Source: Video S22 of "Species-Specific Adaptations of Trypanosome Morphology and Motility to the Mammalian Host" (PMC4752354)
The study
The authors use high-speed microscopy to compare how four livestock-infecting African trypanosome species move, in blood from different hosts, in fluids of different viscosity, and among artificial obstacles.

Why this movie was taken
Arrays of PDMS (silicone) pillars, with diameters in the range of red blood cells, serve as a fixed stand-in for blood cells. Here a live Trypanosoma vivax cell, strain IL 2136, purified from infected mouse blood and placed in buffer, is filmed in an array of regularly spaced, same-sized pillars. The large ringed discs are the pillars seen from above. No fluorescent marker is described; the image is greyscale. In these parasites the flagellum is attached along the cell body, with its tip at the anterior end. Single panel. The study recorded at 500 frames per second (2 ms per frame); the label says the movie is slowed 170 times, and some frames are repeats. There is no clock or scale bar. Pillar size and spacing are not given for this movie; the study used diameters of 8, 10 or 12 µm and gaps of 3 to 6 µm.

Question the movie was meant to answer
How do the flagellum and cell body move, wave by wave, when the cell is among pillars, and how does the cell's position change?

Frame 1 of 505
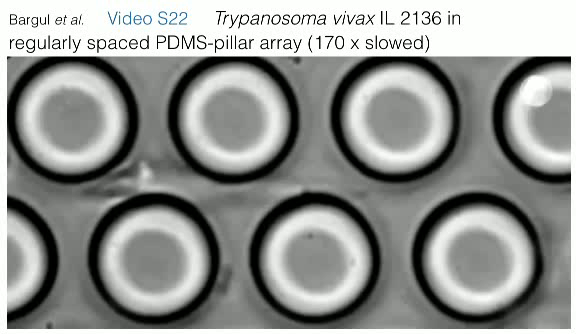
A single *Trypanosoma vivax* cell is threading the corridor between two staggered rows of pillars. Its engine is one flagellum, whose dynein motors slide the axoneme's microtubules past each other. Because the flagellum is attached along the body, each bend also deforms the flexible, microtubule-supported cell. In trypanosomes generally, waves starting at the anterior tip and running toward the base pull the cell forward, tip first, while waves from base to tip can reverse or reorient it. At this scale viscosity dominates and there is no coasting, so each wave's displacement depends on the push against fluid or a solid surface. The fixed pillars, standing in for blood cells, test whether obstacles give the waves a useful foothold or hinder them.

At this moment the parasite seems to lie roughly lengthwise along the corridor: faint, low-contrast streaks run between the rows, with a sharper, bright, bent region beside the leftmost upper pillar and a fainter bright stretch reaching the top of a lower pillar further along. The bright bend is probably a strongly curved or tilted part of the body or flagellum. One frame cannot settle which end is anterior, which way waves travel, or whether the cell is advancing; those need the following frames.

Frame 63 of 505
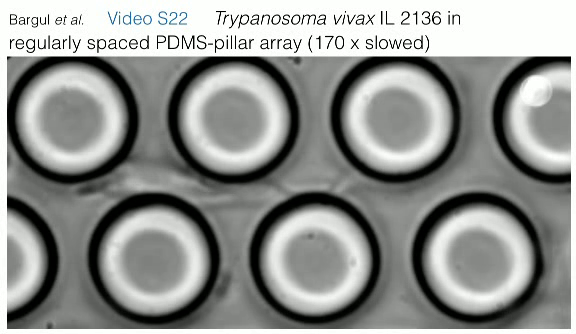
The flagellum is passing bends along the cell while the cell itself stays nearly in place. Two fine, oppositely slanted segments have come into view on either side of the top of the second complete lower pillar, and both shift toward the thicker part of the body. They are probably the slender anterior with its flagellum, arched by one bend around the pillar. The bright bend near the leftmost upper pillar drifts the same way, then fades as that stretch smooths into long streaks, so it was a passing deformation rather than a fixed structure.

If the fine end is anterior, these are tip-to-base waves, the pulling stroke. The darker opposite end, probably posterior, hardly moves, so net advance is not yet evident. If playback is 25–30 frames per second, this spans only about 12–15 ms, probably part of a beat. Contact with the pillar could give the wave purchase, but overlap in projection could look similar.

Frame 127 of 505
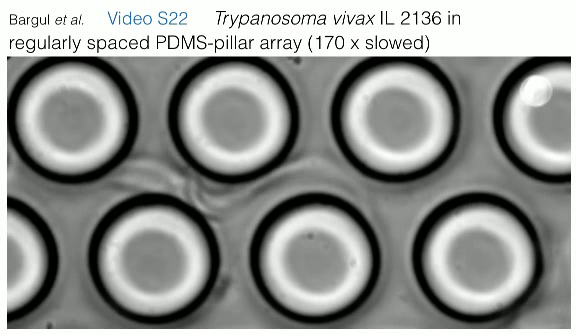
The parasite bends in two places at once, at its thin front and in mid-body. A nearly straight mid-body stretch becomes a deep S-shaped fold beside the second upper pillar, its trough deepening into the gap between the two complete lower pillars. Meanwhile the thin front end flicks forward beneath the third upper pillar by about frame 99. It then swings down and back along the far flank of the second complete lower pillar, and the stretch behind it rises as a smooth arch over that pillar. The whole cell now weaves through the staggered array, showing how flexible its microtubule-supported body is.

The sweep of the free end as the arch takes shape is what a wave started at the flagellar tip would do, so it supports the tip-to-base reading. The mid-body fold grows almost in place, so it cannot show which way it is travelling. Dynein-driven sliding probably generates both curvatures, and the pillars may brace them, though contact is not certain. The presumed posterior end has been drawn forward by about a tenth of a pillar spacing. Deeper bending alone could do that, so this is not yet evidence of advance.

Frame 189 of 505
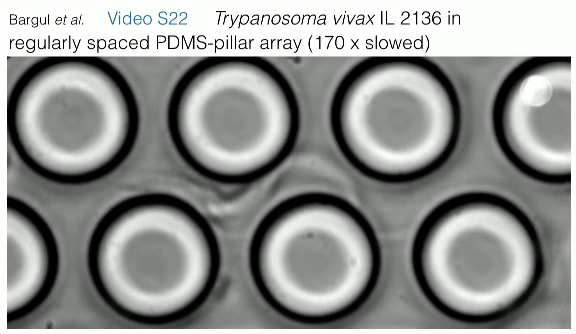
The parasite is now sliding forward while its thin tip explores the next gap. The presumed posterior end advances by about a fifth of a pillar spacing along the corridor. After about frame 160 the faint tip emerges from beside the far flank of the second complete lower pillar and reaches most of the way across the gap toward the third. Both ends have therefore moved forward, which folding alone would not produce.

The steep mid-body fold settles as a tight V beneath the second upper pillar, and the arch ahead of it steepens into the space between the second and third upper pillars, its crest hardly advancing. The V drifts slightly forward, but much less than the rear end does, so relative to the body it is travelling rearward. Its drift therefore does not count against tip-to-base waves, the pulling stroke. The bends stay close to the same pillars while the body slides through them, as if the pillars, probably touched on alternate sides, were giving the flagellum something to pull against. Some of the tip's appearance could come from moving into focus, but it lengthens progressively from one exposure to the next.

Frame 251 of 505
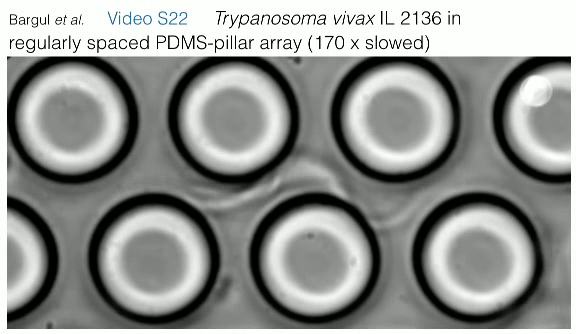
The parasite keeps advancing, tip first, and the body behind follows the path the tip has opened. The faint flagellar tip can be followed as it crosses the gap beyond the second complete lower pillar, turns up to the third upper pillar by about frame 230, then curves over toward the shoulder of the third lower pillar. The stretch behind it becomes a clear trough in the gap, so the cell follows a wavy path set by the staggered pillars. Meanwhile the presumed posterior end moves forward by almost a quarter of a pillar spacing.

The tight V beneath the second upper pillar opens into a shallow curve where it stood, and the arch over the second complete lower pillar barely moves. Stored length is therefore probably being paid out forward, with the body sliding along a nearly fixed track. Because the rear and the tip move forward together, this is real advance and not just unfolding. New bends appear at the tip while older ones stay beside their pillars, which is how tip-to-base waves look when the body is pulled through them with little slip.

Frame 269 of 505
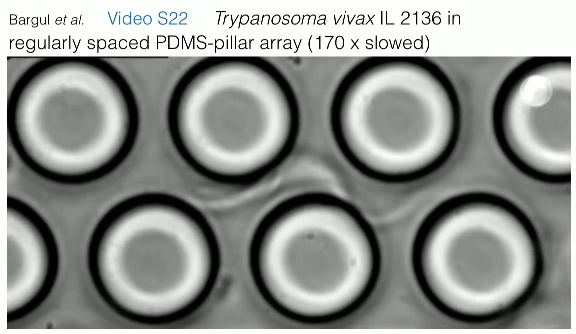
The parasite changes only slightly, because this interval holds just one new camera exposure, about 2 ms. The opened rear curve beneath the second upper pillar and the arch over the second complete lower pillar keep their places. The trough in the next gap lifts a little off the flank of the lower pillar, and the faint tip ahead of it reaches slightly farther toward the top of the third lower pillar.

Such small steps are what a continuously beating axoneme should show over so short a time, so this is not a pause. The lift of the trough probably reflects dynein shifting curvature along the thin anterior, and the tip's extra reach continues its forward course. The faint posterior end does not move by a measurable amount here. The staggered pillars could be bracing the shape, but one exposure cannot separate bracing from a slow phase of the beat.

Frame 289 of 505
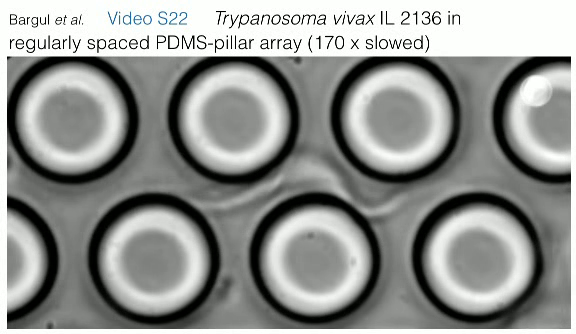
The parasite's front bend travels rearward while the body slides forward beneath it. The trough ahead of the second complete lower pillar moves back and up along that pillar's flank, and becomes better defined without clearly deepening. The thin anterior beyond it curves over beneath the third upper pillar and reaches down toward the top of the third lower pillar. The arch over the second complete lower pillar and the open rear curve keep their places, but the faint posterior end behind that curve slides forward by several hundredths of a pillar spacing.

This is the pattern of a tip-to-base wave that pulls the cell. Dynein-driven sliding passes curvature toward the base, and the body moves the opposite way. The pillar flank probably gives the trough something to push against, since the bend shifts only slightly as the body passes. Some of the sharper contrast may come from the anterior tilting into focus, but the shift of the trough is a real change of position.

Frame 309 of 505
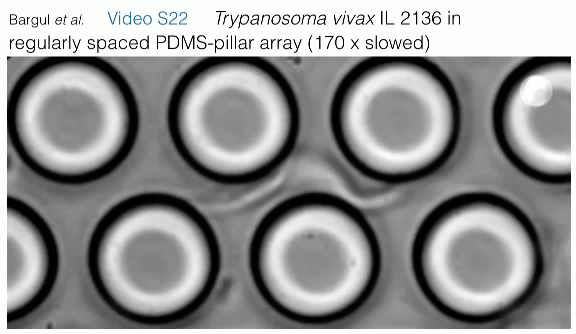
The parasite's front bend keeps moving toward the body as the rear is drawn forward. The trough lifts steadily off the flank of the second complete lower pillar, its low point edging back toward that pillar's top, and the limb ahead of it flattens close beneath the third upper pillar. The arch behind keeps its crest and the open rear curve keeps its place, but the posterior end slides along it toward the gap by just under a tenth of a pillar spacing.

This is another rearward step of the same bend, again with forward movement of the rear, so it strengthens the tip-to-base reading, the pulling stroke. The trough also becomes shallower, so partial relaxation or a roll of the cell could contribute. Dynein activity is probably redistributing curvature along the anterior flagellum, and the third upper pillar may now offer it a surface to push against, though contact is not certain.

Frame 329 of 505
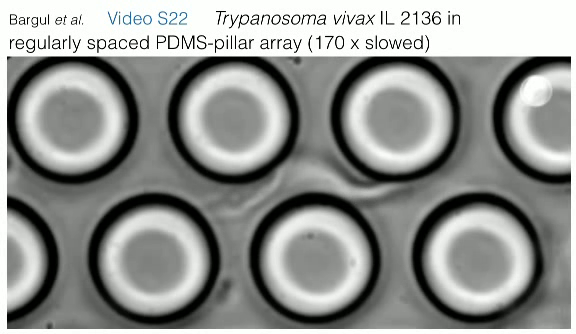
The parasite is deforming along its whole visible length while its rear continues to be pulled forward. The anterior trough lifts farther and grows shallower over the shoulder of the second complete lower pillar, and its forward limb lies closer beneath the third upper pillar. The arch loses some height on that side. Behind it, the smooth rear band becomes a steeper, kinked curve beneath the second upper pillar, with a fainter, divided outline, and the posterior end slides another tenth or so of a pillar spacing toward the gap between the two complete lower pillars.

The front trough continues rearward as one bend, while the body moves the other way, as tip-to-base pulling predicts. The rear kink may be this curvature arriving through the flexible body, or dynein bending the rear locally. It may also be compression as the thicker body is drawn into the gap. The altered outline also suggests some roll or tilt.

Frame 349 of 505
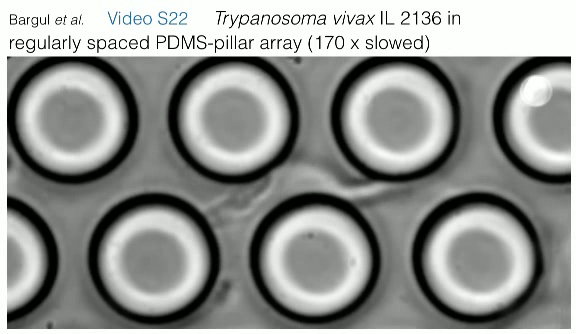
The parasite's forward slide slows almost to a stop as its rear draws up beside the first complete lower pillar. Beneath the second upper pillar, the rear band becomes irregular and splits into two faint outlines. One makes a small kink in the gap, and the other runs back toward the shoulder of the first complete lower pillar, where the posterior end now lies. These outlines may be the two margins of the body, or the body and its attached flagellum, separating in view as this stretch rolls or tilts. Bending alone would not easily double the outline.

Ahead, the trough shifts slightly rearward over the second complete lower pillar, and its forward limb straightens beneath the third upper pillar; the arch also appears a little flatter. Beyond the limb, the thin anterior now slopes down more clearly to the third lower pillar, starting the next bend. The front therefore keeps passing curvature rearward after the rear has nearly stopped, so a wave does not always bring advance. The body may be meeting more resistance, or this may be the weak phase of the beat.

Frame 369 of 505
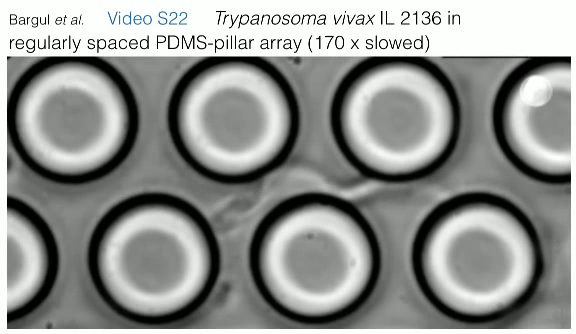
The parasite's rear half keeps deforming in place, while its thin, presumed anterior part carries a new bend toward the body. Beneath the second upper pillar, the two rear outlines become better separated around a small dark, lens-shaped patch, and the sharp kink in the lower outline relaxes into a smoother curve. This fits the rear body rolling or tilting, perhaps as the attached flagellum twists it, although a focus shift could produce a similar change.

Ahead, the arch over the second complete lower pillar flattens a little and its crest edges rearward. Beyond the bright limb beneath the third upper pillar, the flagellum now turns down to the shoulder of the third lower pillar, and this descending side moves rearward. A short stretch reappears beyond the top of that pillar, probably the upturned tip. A new crest followed by a new trough is the front-first order of tip-to-base beating. The posterior end stays beside the first complete lower pillar, so this wave has not yet moved the cell farther along.

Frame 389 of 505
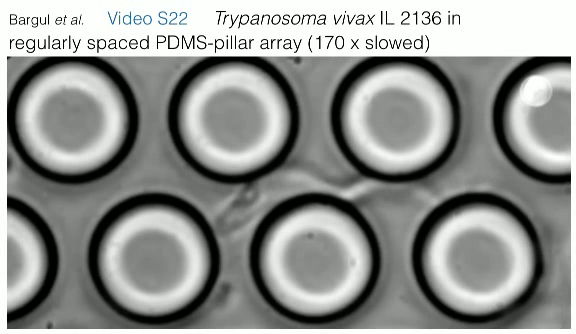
The parasite's thin, presumed anterior part passes a new bend rearward while the rear half unkinks. The crest beneath the third upper pillar moves toward the body, and the descending side beyond it sweeps back from the shoulder of the third lower pillar by more than a tenth of a pillar spacing. The short upturned stretch beyond the top of that pillar, probably the tip, moves back the same way. Crest, descending side and tip moving together show a travelling bend, so this is a tip-to-base wave and not just a change of focus.

Behind it, the older arch over the second complete lower pillar grows lower and longer, and its steep rear side fades. The rear body swings toward the second upper pillar, carrying its paired outlines and small dark patch upward into a straighter, slanting course. Released curvature, with some roll, probably explains this. The posterior end does not slide farther forward, so the wave is now moving past the body instead of pulling it along.

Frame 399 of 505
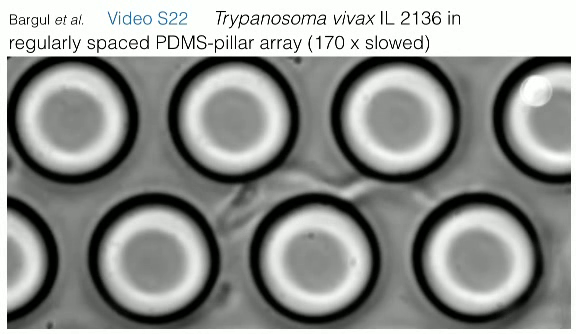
The parasite's front bend takes another small step toward the body. These ten frames hold one new camera exposure, about 2 ms, so little change is expected. The descending side of the front bend, near the shoulder of the third lower pillar, moves rearward by about a twentieth of a pillar spacing, and the upturned stretch beyond that pillar's top moves with it. Behind it, the bright limb beside the second complete lower pillar shifts only marginally, and the low, lengthened older arch holds.

In the rear body, the paired outlines near the second upper pillar look slightly closer around a narrower dark patch. This fits continued roll as curvature relaxes, though a small focus change would look the same. The step continues the earlier rearward movement of the same bend, so it supports a tip-to-base wave. The posterior end does not visibly advance.

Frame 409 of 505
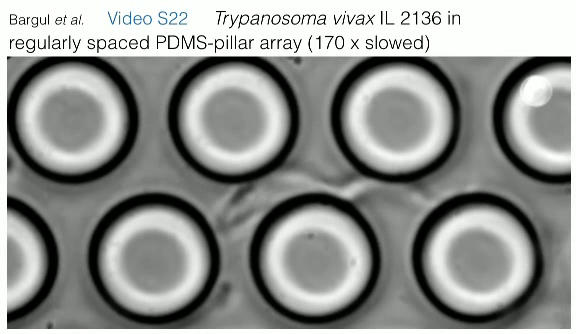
The parasite nearly keeps its shape over this single camera exposure, but its front bend edges rearward again. The descending side near the shoulder of the third lower pillar and the short upturned stretch beyond that pillar's top each shift a few hundredths of a pillar spacing toward the body. The bright limb and the long, low arch over the second complete lower pillar barely move. The dark streak between the paired rear outlines looks slightly crisper, and the rear body begins to lift slightly toward the second upper pillar. That could be continued roll, though a focus change could add to the contrast.

The step is small but has the same direction as the ones before it, as a steadily travelling tip-to-base bend would give. Dynein has therefore not paused. The cell as a whole does not advance.

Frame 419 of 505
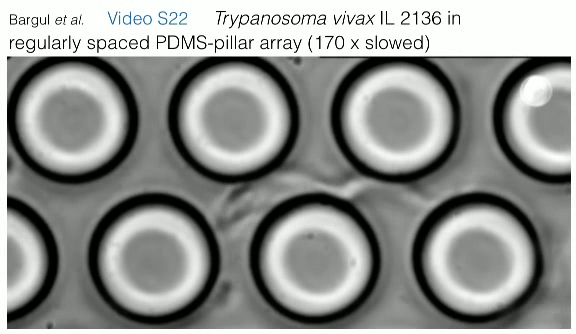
The parasite's thin, presumed anterior part makes one very small adjustment, then holds its shape. The descending side of the front bend, near the shoulder of the third lower pillar, shifts slightly rearward at the start and then stays there, and the short upturned stretch beyond that pillar's top moves back more clearly. The bright limb beneath the third upper pillar follows by a small amount. In the rear body, the paired outlines still flank a narrow dark streak, while the lower part lifts slightly toward the second upper pillar.

An early step followed by a hold is what a single new camera exposure shown repeatedly gives, so it says nothing about dynein working in bursts. The tip region moves more than the limb behind it, as expected of a tip-to-base wave moving in from the front. Neither end of the cell advances.

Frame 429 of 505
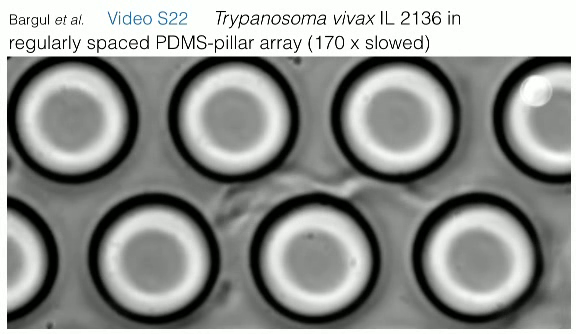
The parasite continues to pass its front bend toward the body in one more small step. The descending side near the shoulder of the third lower pillar and the bright limb beside the second complete lower pillar both move slightly rearward, the limb a little more than in the exposure before. In the rear body near the second upper pillar, the dark streak between the paired outlines looks softer and more broken, and the lower outline lifts toward the corridor's middle. This fits more roll and straightening of that stretch, although a small focus change could also soften it.

This is again only one camera exposure, about 2 ms. The front bend and the limb behind it are now moving together, as parts of one tip-to-base wave should. The rear body shows no matching forward movement, so the wave is slipping past the pillars without pulling the cell on.

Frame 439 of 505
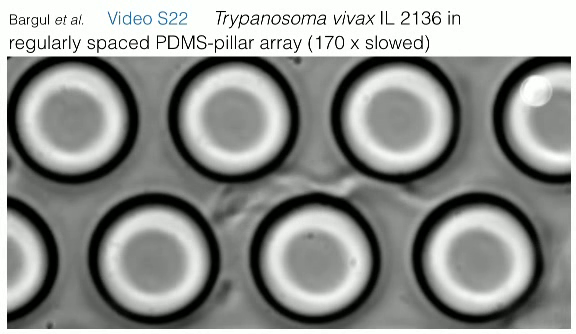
The parasite's wave creeps rearward along its whole visible length. The limb beneath the third upper pillar and the descending side of the front bend, near the shoulder of the third lower pillar, each move a few hundredths of a pillar spacing toward the rear. The rear body also shifts slightly rearward and toward the second upper pillar, and its dark streak stays broken and softer. That could be slow further roll as the attached flagellum twists this stretch, or a small loss of focus.

The front features have been moving this way for several exposures, so a tip-to-base wave remains the better explanation. But because the rear shifts the same way, part of this step may also be a slight backward slip of the whole cell. A swimmer without inertia would do this whenever its flagellum loses purchase, though the movie cannot show the forces. In any case, the cell is not advancing here.

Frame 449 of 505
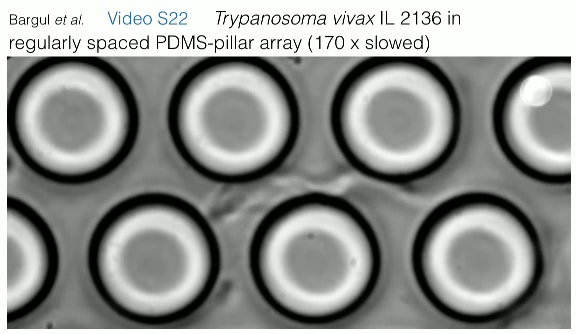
The parasite's bent limb slides rearward over the second complete lower pillar. In this single camera exposure the bright limb moves about three hundredths of a pillar spacing toward the rear and lifts slightly from the pillar. The front trough near the shoulder of the third lower pillar begins to rise into the gap, although its descending side hardly shifts. The rear body moves slightly rearward and upward too, and its broken dark streak stays in place relative to it.

The movement now passes mainly through the limb, behind the front bend, as expected when a tip-to-base wave moves toward the base. The small rearward shift of the body suggests that the cell is giving back a little ground, although a roll or tilt could produce some of it. Dynein is still redistributing curvature, but the pillars are not converting it into forward movement at this moment.

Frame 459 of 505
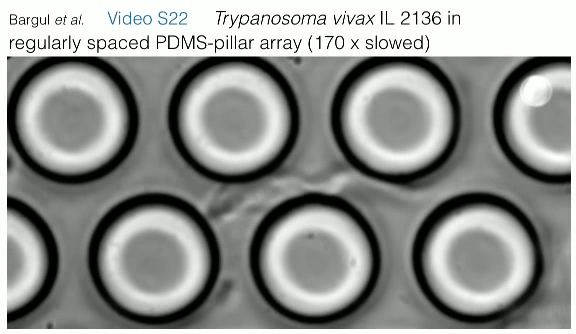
The parasite's front trough travels rearward and lifts off the third lower pillar. The descending side of the front bend becomes less steep, and the lowest stretch levels off in the gap beneath the third upper pillar, nearer the body. The limb beside the second complete lower pillar moves rearward again by a similar small step. The paired rear outlines shift only slightly and show no clear further roll.

This is the same front bend that formed over the third lower pillar, now carried toward the base and growing shallower. Its lift off the pillar resembles the way the earlier trough rose off the second complete lower pillar, so a second half-wave seems to be following the first. Dynein is probably passing curvature along the flagellum, with some loss of amplitude. Part of the thin anterior may also be leaving focus. The rear does not advance, so the wave is still not pulling the cell forward.

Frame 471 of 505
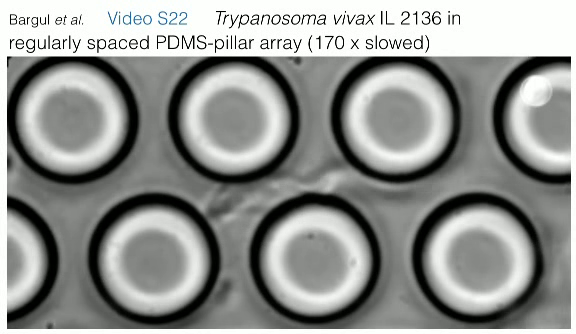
The parasite's front trough continues toward the body and grows shallower, while the rear half stays in place. Early in the interval, the dark stretch that had pressed against the underside of the third upper pillar disappears from there. The trough then lies higher in the gap and nearer the second complete lower pillar, and the crest between it and the bright limb flattens away. The limb itself moves a few hundredths of a pillar spacing rearward. The outermost anterior becomes too faint to follow.

The front bend is therefore passing rearward while losing curvature, as a tip-to-base wave would when the stiffer body damps it. In *T. brucei* such damping of waves by the cell body has been described (PMC3499580). Relaxation or a tilt out of focus may add to the fading. The apparent loss of reach at the front is not evidence of backward movement, because the tip cannot be traced here. The rear does not advance.

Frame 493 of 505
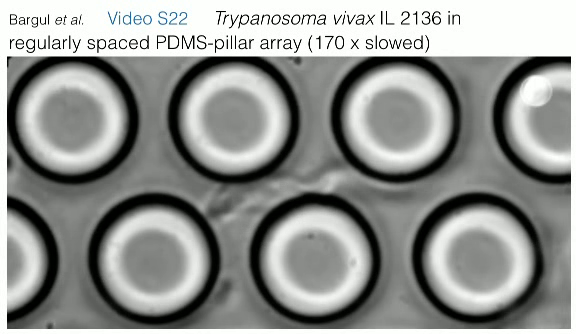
The parasite shows no change because the same image is held through this interval. The faint, levelled anterior in the gap beneath the third upper pillar, the bright limb and low arch over the second complete lower pillar, and the paired rear outlines all keep their places. A beating flagellum would shift at least slightly over the two exposures this interval should contain, so the hold is not a pause in dynein activity. It says nothing about what the flagellum did next.

In this final posture the rear lies beside the shoulder of the first complete lower pillar, whereas it began below the leftmost upper pillar. The rear has therefore come forward by about four fifths of a pillar spacing, and the thin anterior has reached the third lower pillar. Because the rear moved forward steadily while the tip also extended into new gaps, the cell has advanced, tip first. The bends that accompanied it travelled from the tip toward the body, the pulling stroke.

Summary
The parasite moves by one flagellum, whose dynein-driven bends deform the flexible body to which it is attached. A new image appears every ten frames, so at 2 ms per exposure the movie covers about 94 ms, and its last image is held from frame 471. At first the cell lay along the corridor, its rear near the leftmost upper pillar. By frame 127 (about 25 ms) a deep S-fold had formed in mid-body, and the thin front had flicked forward and wrapped down beside the second complete lower pillar. Between about frames 80 and 340 (16–68 ms) the rear slid forward steadily, by about 0.8 pillar spacing. The tip meanwhile crossed the next gap, turned up to the third upper pillar and reached the third lower pillar. After that the body stopped advancing, but the flagellum kept passing a crest and a trough toward the rear.

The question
Largely answered for this one stretch. The cell advances tip first, weaving between the staggered rows, and bends travel from tip to base. One trough, formed in the gap ahead of the second complete lower pillar around frame 200, can be followed rearward to that pillar's top. The next crest and trough follow it after frame 340. While the cell advances, each bend stays close to its pillar and the body slides through it. After frame 340 the bends move backward past the pillars, and the rear body slips back slightly, by under a tenth of a spacing. If the spacing lies in the study's range of 11–18 µm, the advance is about 9–14 µm in roughly 54 ms, a fast burst. The study reports a top speed of 205 µm/s in its narrow arrays, so the lower end is likelier. Pillar size is not given here, and only about one to two beats are shown, so displacement per wave cannot be averaged. There is no pillar-free view of this cell to show whether pillars help.

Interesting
1. The cell slips little while advancing. From about frames 200 to 321 the body moved forward by about 0.4 pillar spacing while the front trough moved back by about 0.15, so the body gained roughly three quarters of the wave's travel along it. Pillars may act as pegs against which each bend pushes. In *T. brucei*, pillars of blood-cell size and spacing raise speed and persistence (PMC3499580). Confidence: moderate for the low slip, low to moderate for the cause. Test: measure the same ratio for one cell swimming in and out of the array, and use flexible pillars to read the forces.

2. Advance stops while waves continue. The rear comes to rest beside the first complete lower pillar just as the tip meets the third. Either the thicker body is held up, or the new bend finds no useful foothold. A weak phase of each beat could look the same. Confidence: high that it stops, low for why. Test: follow many beats at 500 frames per second and relate each step to which pillars the cell touches.

3. The rear body shows paired outlines around a dark patch from about frame 349, then swings up and straightens. This may be the body and attached flagellum separating in view as the cell rolls. *T. brucei* rotates as it swims (PMC3499580). Confidence: low, since defocus could look similar. Test: label flagellum and body separately and image several focal planes at high speed.

